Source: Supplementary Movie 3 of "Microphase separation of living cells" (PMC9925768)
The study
The authors grow Dictyostelium discoideum cells (axenic strain AX2) at high density on a dish bottom under a millimetre-scale film of liquid nutrient medium, film how the cells distribute themselves over days, and test what controls this using experiments, a simple model and cell-based simulations.

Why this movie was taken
It tests the role of calcium-dependent cell-cell adhesion. Aggregates had formed for 2.5 days in normal air (21% O2). EDTA, which binds calcium, was then injected into the medium; t = 0 is the first frame. Single panel, transmitted light on an inverted microscope, 4X objective, no fluorescent marker. Dark regions are packed, multi-layered cell assemblies (aggregates); the light grey, grainy background is a lower-density layer of cells. Printed clock from 0 to 11 min; scale bar 500 µm. Where in the dish EDTA was injected relative to this field is not stated.

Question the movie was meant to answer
Do the aggregates change after EDTA is added, and if so how, how soon and where in the field?

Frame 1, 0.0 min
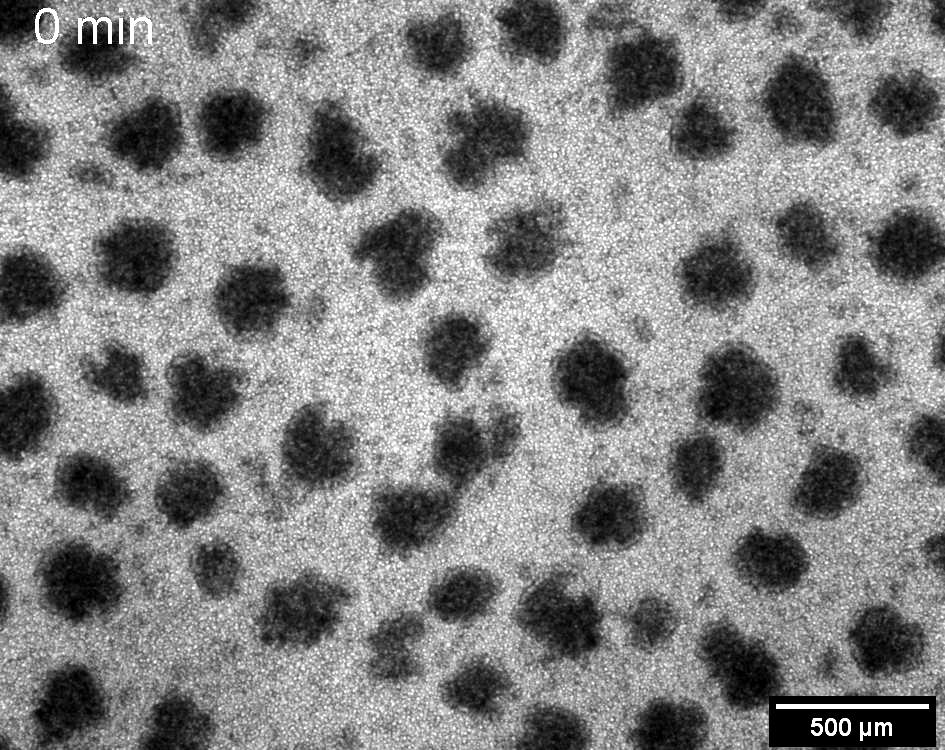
The Dictyostelium amoebae have sorted themselves into two coexisting populations: multilayered aggregates and a thinner layer of cells between them, seen as fine grain roughly at single-cell scale. Because they sit in nutrient medium, these are probably growing cells rather than the starved cells that stream together toward cAMP. Respiring cells under a millimetre of liquid can use oxygen faster than it diffuses down, so oxygen supply is a likely influence on where they gather, but this movie probes what holds them together. In other work, growing and early-developing cells adhere partly through DdCad-1, a calcium-dependent surface protein whose contacts EDTA disrupts, while later contacts, such as those made by csA, resist EDTA. If calcium-dependent bonds carry the load here, chelation should let the mounds loosen and spread; if not, they should persist.

At the first frame cohesion looks intact. Dozens of aggregates, mostly 200–300 µm across, absorb and scatter enough light to look dark, with fairly sharp margins against the cell layer. Some are paler, so probably thinner or looser, and several are lobed or joined to a neighbour, which could mean fusion or splitting; one frame cannot say. No part of the field yet shows dispersal.

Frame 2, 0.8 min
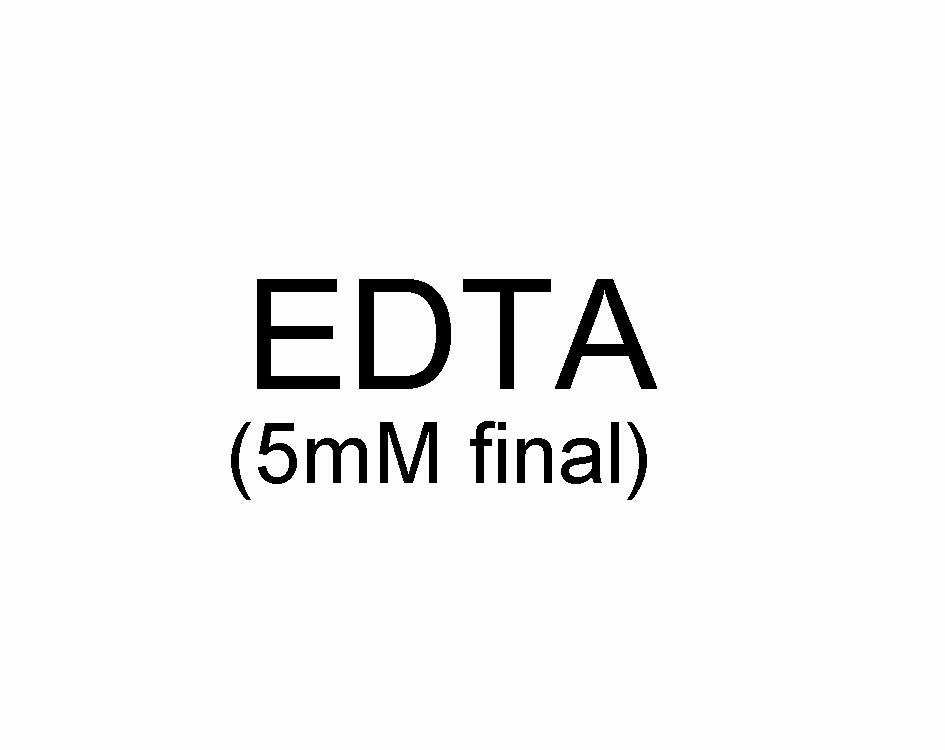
The amoebae are hidden here: a title card announcing EDTA at 5 mM final replaces the field, so nothing can be said about whether the aggregates have begun to loosen. Because the card follows the intact field, that earlier frame probably serves as the pre-EDTA baseline, though the card prints no clock and cannot fix the injection time.

At 5 mM, EDTA probably exceeds the free calcium in the medium and should strip it from DdCad-1-type contacts, but it also binds magnesium and can acidify weakly buffered medium, so a response would not by itself identify the adhesion molecule. "Final" means after mixing. By diffusion alone, EDTA would need roughly ten minutes or more to cross a millimetre of liquid, but only seconds to enter a mound: this study's supplement puts the height of a smaller aggregate (radius 70 µm) at about 30 µm, so these are probably low, flattened piles tens of micrometres thick. A response within a minute or two, or one that sweeps across the field, would therefore suggest delivery by injection flow.

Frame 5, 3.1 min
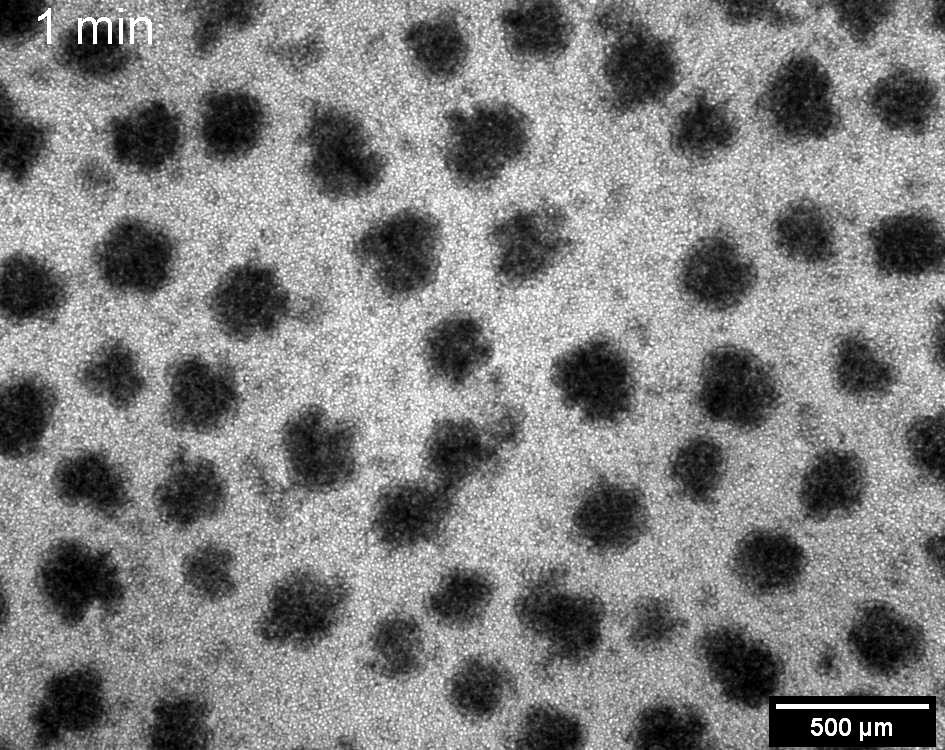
The aggregates are still holding together at 1 min on the printed clock, while their cells keep remodelling them. Dozens of mounds remain dark and compact, mostly 200–260 µm across as at baseline, each has stayed close to its place, and the cell layer between them keeps its fine grain. Outlines have nonetheless changed. Two lobed mounds above the centre have filled their notches, while about as many others have become more notched as rounder, so there is no net rounding or fraying. An untreated aggregate in the same study changes its outline by a similar fraction in a minute, so this is probably the ordinary churning of a cohesive but mobile pile rather than a response to EDTA. No front of dispersal crosses the field.

This does not yet show that adhesion is calcium-independent. EDTA may not have reached the mounds, especially if it arrives mainly by diffusion. Even if it has weakened the contacts, the cells must still move apart: Dictyostelium amoebae typically crawl around 10 µm per minute, about one cell diameter. That allows local reshaping but not the collapse of a whole mound by now, so a fast collapse would probably need fluid flow or slumping of loosened piles.

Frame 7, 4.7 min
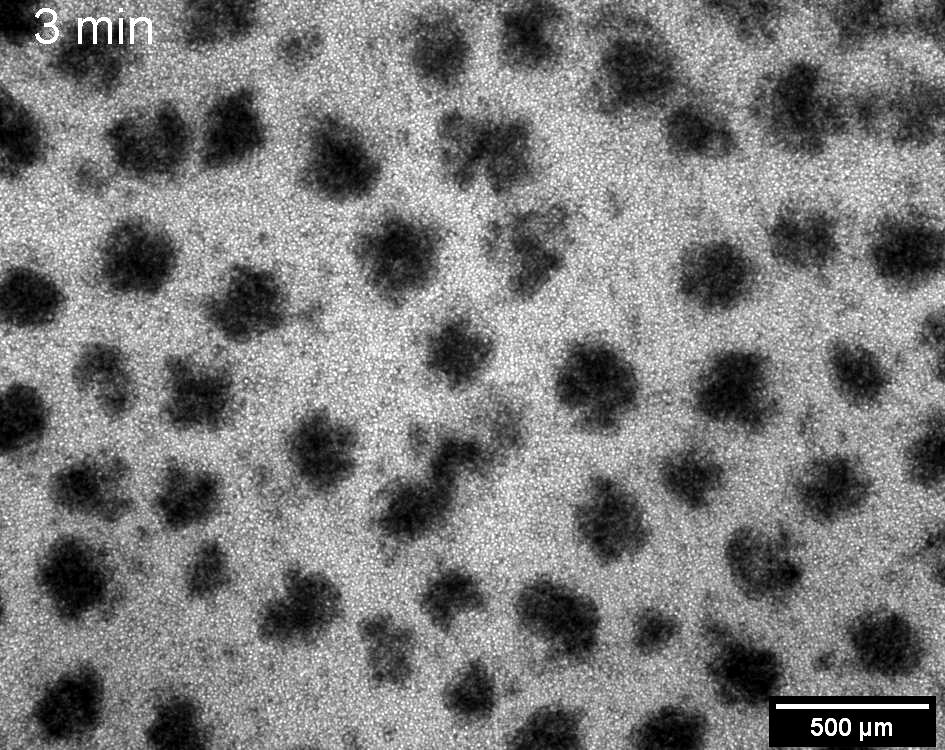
The mounds are starting to lose cohesion, unevenly. By 2 min on the printed clock most still look compact, but two round mounds near the upper right have gained deep notches within a minute. The change becomes general between 2 and 3 min: more than half of the outlines grow more ragged or join a neighbour, and roughly a third of the cores pale while many neighbours stay dark. The clearest loss is near the upper right edge, where one notched mound has thinned to a diffuse patch and a haze of cells or small clumps spans a gap that was about 100 µm wide at 1 min. Scattered mounds elsewhere have also thinned, so this is at most a hint of a front.

Even if cells crawled in from both sides at about 10 µm per minute, they would have covered less than half of that gap in two minutes. Loosened cells and clumps are probably being carried by flow or slumping from the piles, as expected if chelation has weakened calcium-dependent contacts. The onset also favours delivery by flow over slow diffusion through the liquid. The whole population shifts together by only about 10 µm, so any lasting current is weak, but a brief injection flow could still have torn some mounds.

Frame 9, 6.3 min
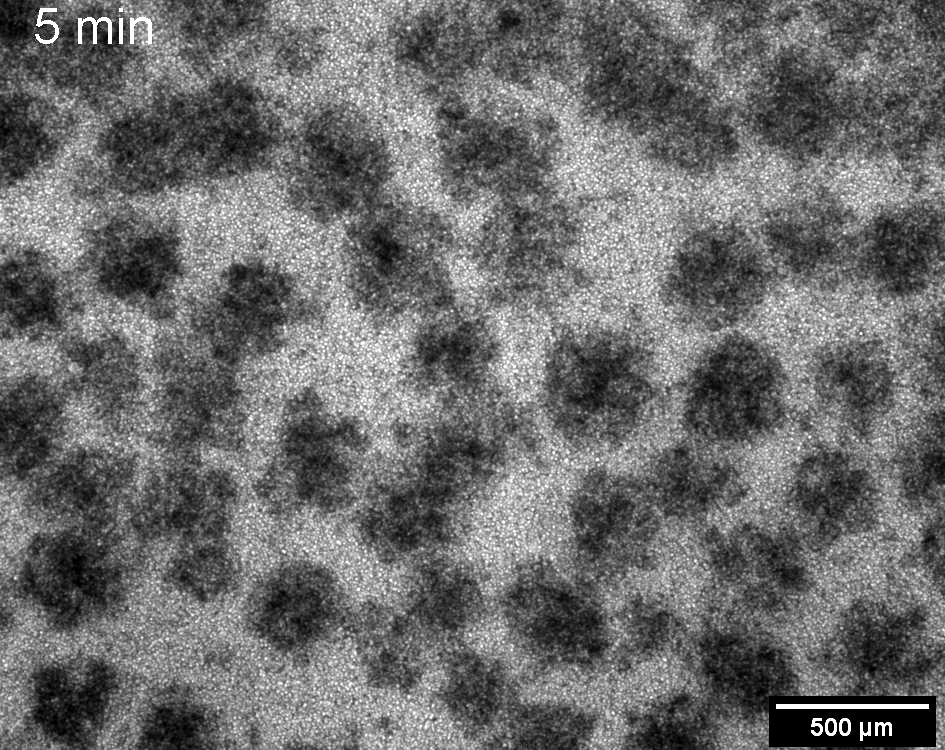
Essentially all the mounds are now loosening, as expected if EDTA has weakened the calcium-dependent contacts that kept them compact. By 4 min about three quarters have paler cores, and by 5 min all those that can be followed do; they are broader, grainier and blurred at the rim, so neighbours along the upper side merge into continuous bands. Some keep a dark core inside a paler skirt, probably cells still stacked or bound while others slide away.

The mounds spread largely in place, with a shared shift of only about 10 µm, which weakens the idea that injection flow simply tore them apart. Margins typically advance by about 30 µm in two minutes, some by nearly 50 µm, somewhat faster than typical crawling, so the piles are probably slumping under their own weight, perhaps helped by gentle flow.

The earlier hint of a front now looks more like a graded response: mounds toward the upper edge have paled most, and the small mounds left of centre are also diffuse, while those at the lower left have begun to pale but stay comparatively dark and compact. EDTA probably arrived unevenly, but the mounds that remain darkest are largely those that began darkest, so thickness also contributes.

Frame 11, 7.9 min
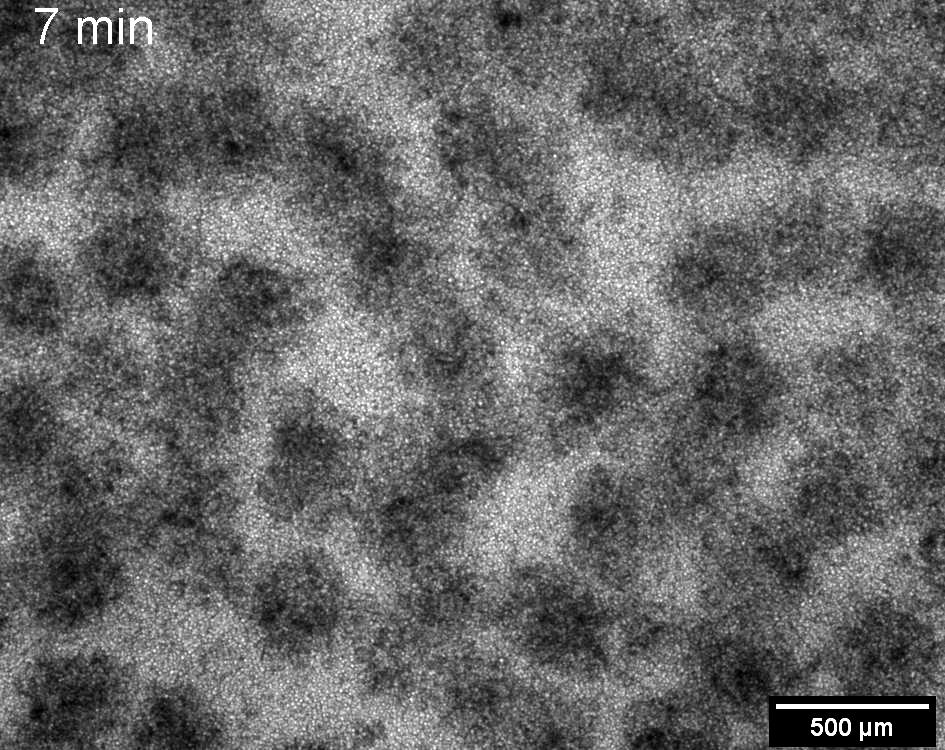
Mounds that had already loosened keep losing their packed state, and the darkest ones are catching up. The lower-left mounds, which had begun to pale by 5 min, are paler and broader by 7 min, and the deep notch in one has filled in. They are therefore responding rather than resistant, but they remain among the darkest in the field. Since they were also among the darkest before EDTA, greater thickness may explain their lag as well as uneven EDTA arrival.

As mounds pale, many gaps between them fill with a grainy haze, and neighbours left of centre merge into one diffuse sheet. This points to cells redistributing from stacks over the surrounding layer more than to lysis, though some may be suspended in the liquid. Most remaining cores stay near their original positions, so local slumping and spreading still explain more than bulk flow.

Mixing is incomplete: pale cores and clearer gaps persist. A few compact clumps, tens of micrometres across, also remain, perhaps held by calcium-independent contacts or simply not yet separated.

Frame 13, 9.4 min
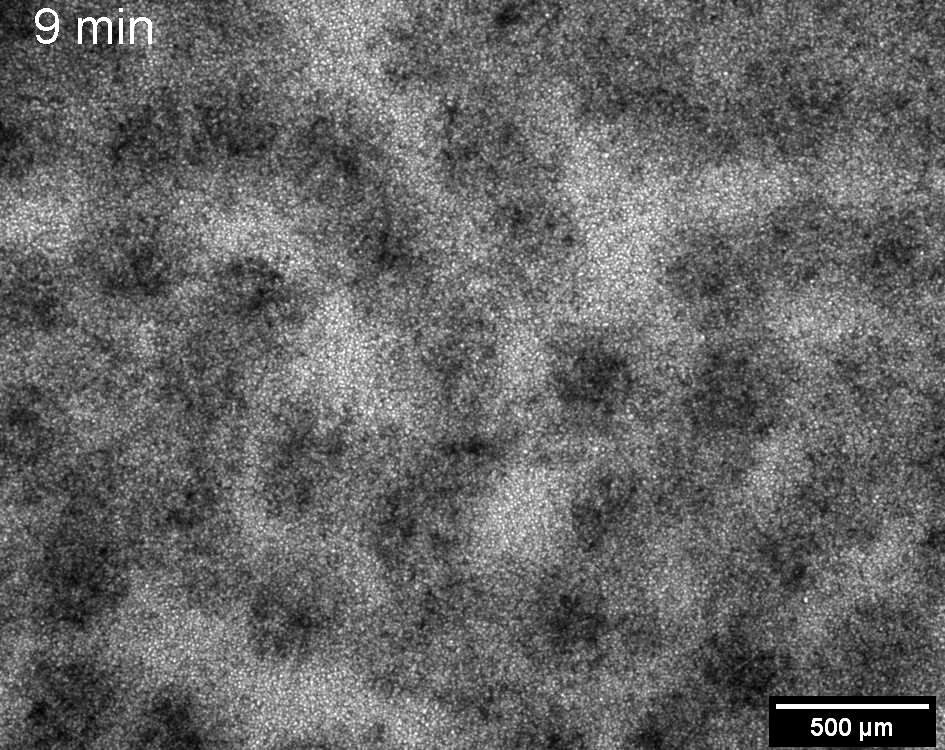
The aggregates continue to come apart, and many of their remaining cores are now breaking up from within. Between 7 and 9 min, a mound left of centre goes from one continuous core to a pale patch with a few dark clumps, most of them roughly 50–100 µm across, and an adjacent clear gap narrows as haze encroaches. Cells released from the stack are probably spreading over the neighbouring layer, while small groups stay bound or stacked for longer. These clumps could reflect calcium-independent contacts, but incomplete separation would look the same.

Contrast across the field falls gradually, without a new front or shared drift, so local spreading remains the best explanation. As piles flatten, gravity should drive them less and crawling should matter more. Fine grain persists in the gaps, which fits a cell layer that has not lysed or lifted off wholesale, but its pattern changes almost completely from minute to minute, so it cannot show that the same cells stayed attached. A mound right of centre and several at the lower left remain comparatively dark, so the cells are not yet evenly distributed.

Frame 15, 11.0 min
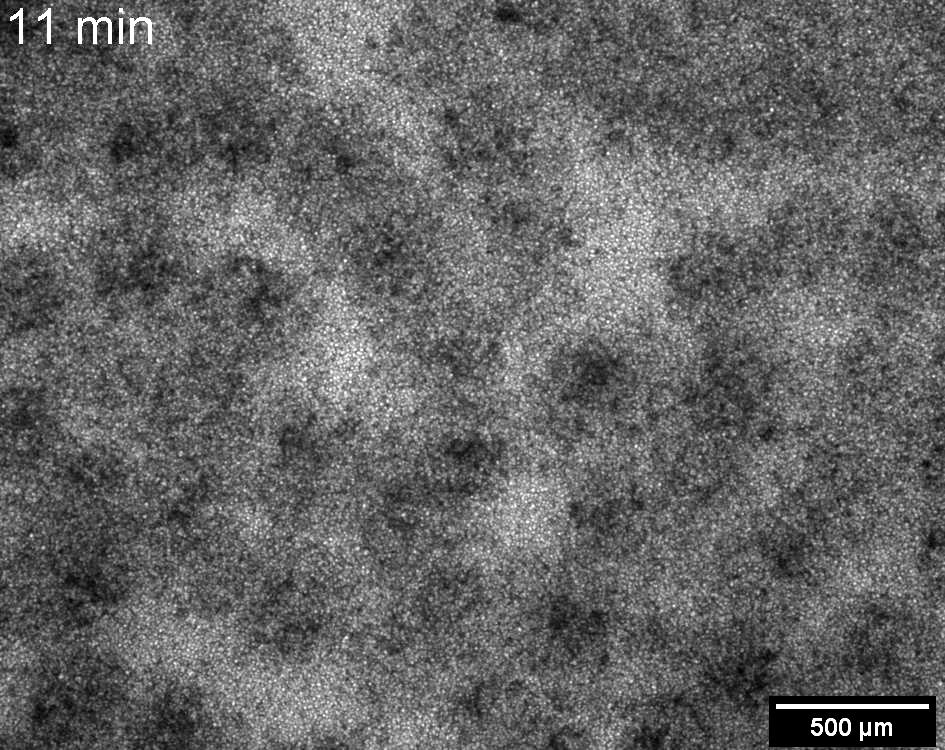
The cells keep redistributing from the old mounds, but more slowly. From 9 to 11 min field contrast falls at about a quarter of its peak rate, the clear gap left of centre narrows as its edges haze over, and the upper right, already diffuse, stays almost evenly grainy. The dark mound right of centre pales only slightly and remains a recognisable core. With the piles flatter, crawling probably now contributes more than slumping.

One residue near the centre does not pale further: a dark streak at the site of the original central mound becomes shorter and thicker, ending as a clump over 100 µm across. Its darkness hardly changes, so this looks less like new aggregation than like a leftover core whose cells stay together and round up, perhaps through calcium-independent contacts. A few loose cells joining it cannot be excluded.

By the last frame the packed aggregates have dispersed into a broad, uneven layer, beginning at 2–3 min and with the lower left still the least even; faint cores keep contrast at a little over 40% of its starting value. This supports calcium-dependent adhesion as a major support, but without an injection-only control or calcium add-back here, flow, magnesium loss or acidification cannot be excluded.

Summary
Growing Dictyostelium cells under liquid had split into packed, multilayered mounds and a thinner layer between them. Mounds persist if contacts between cells keep them stacked; DdCad-1, whose adhesion is EDTA-sensitive in other work [PMC3316131], is a likely calcium-dependent contributor. EDTA, which removes free calcium, should weaken such contacts.

By the printed clock, mounds were compact at 0 and 1 min, remodelling their outlines without net rounding or fraying. Two upper-right mounds gained deep notches by 2 min, and between 2 and 3 min cohesion failed in many places. About three quarters of cores had paled by 4 min and all of those followed by 5 min: dark cores sat in paler skirts, and neighbours merged along the upper side, while lower-left mounds paled less. From 7 to 9 min many cores broke into smaller clumps, and by 11 min the cells formed a broad, uneven layer. Mounds spread mostly in place, their margins advancing about 15 µm per minute between 3 and 5 min, somewhat faster than cells usually crawl, so loosened piles probably slumped, perhaps helped by gentle flow, with crawling contributing more later.

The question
Yes, the aggregates change: they disperse. Loss of cohesion starts at 2–3 min and involves essentially every mound by 5 min. It is fastest from 3 to 6 min and has slowed but not stopped by 11 min, when contrast is a little over 40% of its starting value. It occurs across the field, earliest at the upper right and least advanced at the lower left, with no sharp front. The 1, 3, 5 and 11 min frames show this best.

The movie answers when and where clearly, but why only partly. Prompt dispersal supports calcium-dependent adhesion as a major support. The study's supplement says dissociation is immediate in the injection zone and takes hours elsewhere, so this field is probably in or near that zone. However, no injection-only control, calcium add-back or test of magnesium loss and acidification is shown. The uneven timing has at least two possible sources: paling varies with position, as uneven delivery would predict, and the mounds that stay darkest are mostly those that began darkest and so were probably thickest.

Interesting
Mounds visibly changed shape between 0 and 1 min, before dispersal, some filling notches and as many gaining them. An untreated aggregate in Supplementary Movie 2 changes its outline by a similar fraction in a minute, so these mounds probably behave as fluid, cohesive piles whose cells constantly rearrange. That mobility could let them slump quickly once contacts weaken. Confidence is moderate for the first point, because the control aggregate is smaller, and low for the second. Filming mounds with slowed motility under EDTA would test it.

Small dark clumps outlasted the mounds. One at the site of the original central mound kept its darkness and contracted from a streak to a rounder clump from 8 to 11 min. Some cells may be held by calcium-independent contacts, or may simply not have separated yet. Confidence in the mechanism is low. Longer imaging, and EDTA on csA-null or DdCad-1-null cells, would help.

Fine grain survived in the gaps while mounds fell apart, so attachment to the dish may need less external calcium than stacking does. Confidence is low: the grain pattern turns over almost completely each minute, and individual cells cannot be tracked. Sparse fluorescent labelling and a shear-detachment assay with and without EDTA would test this.

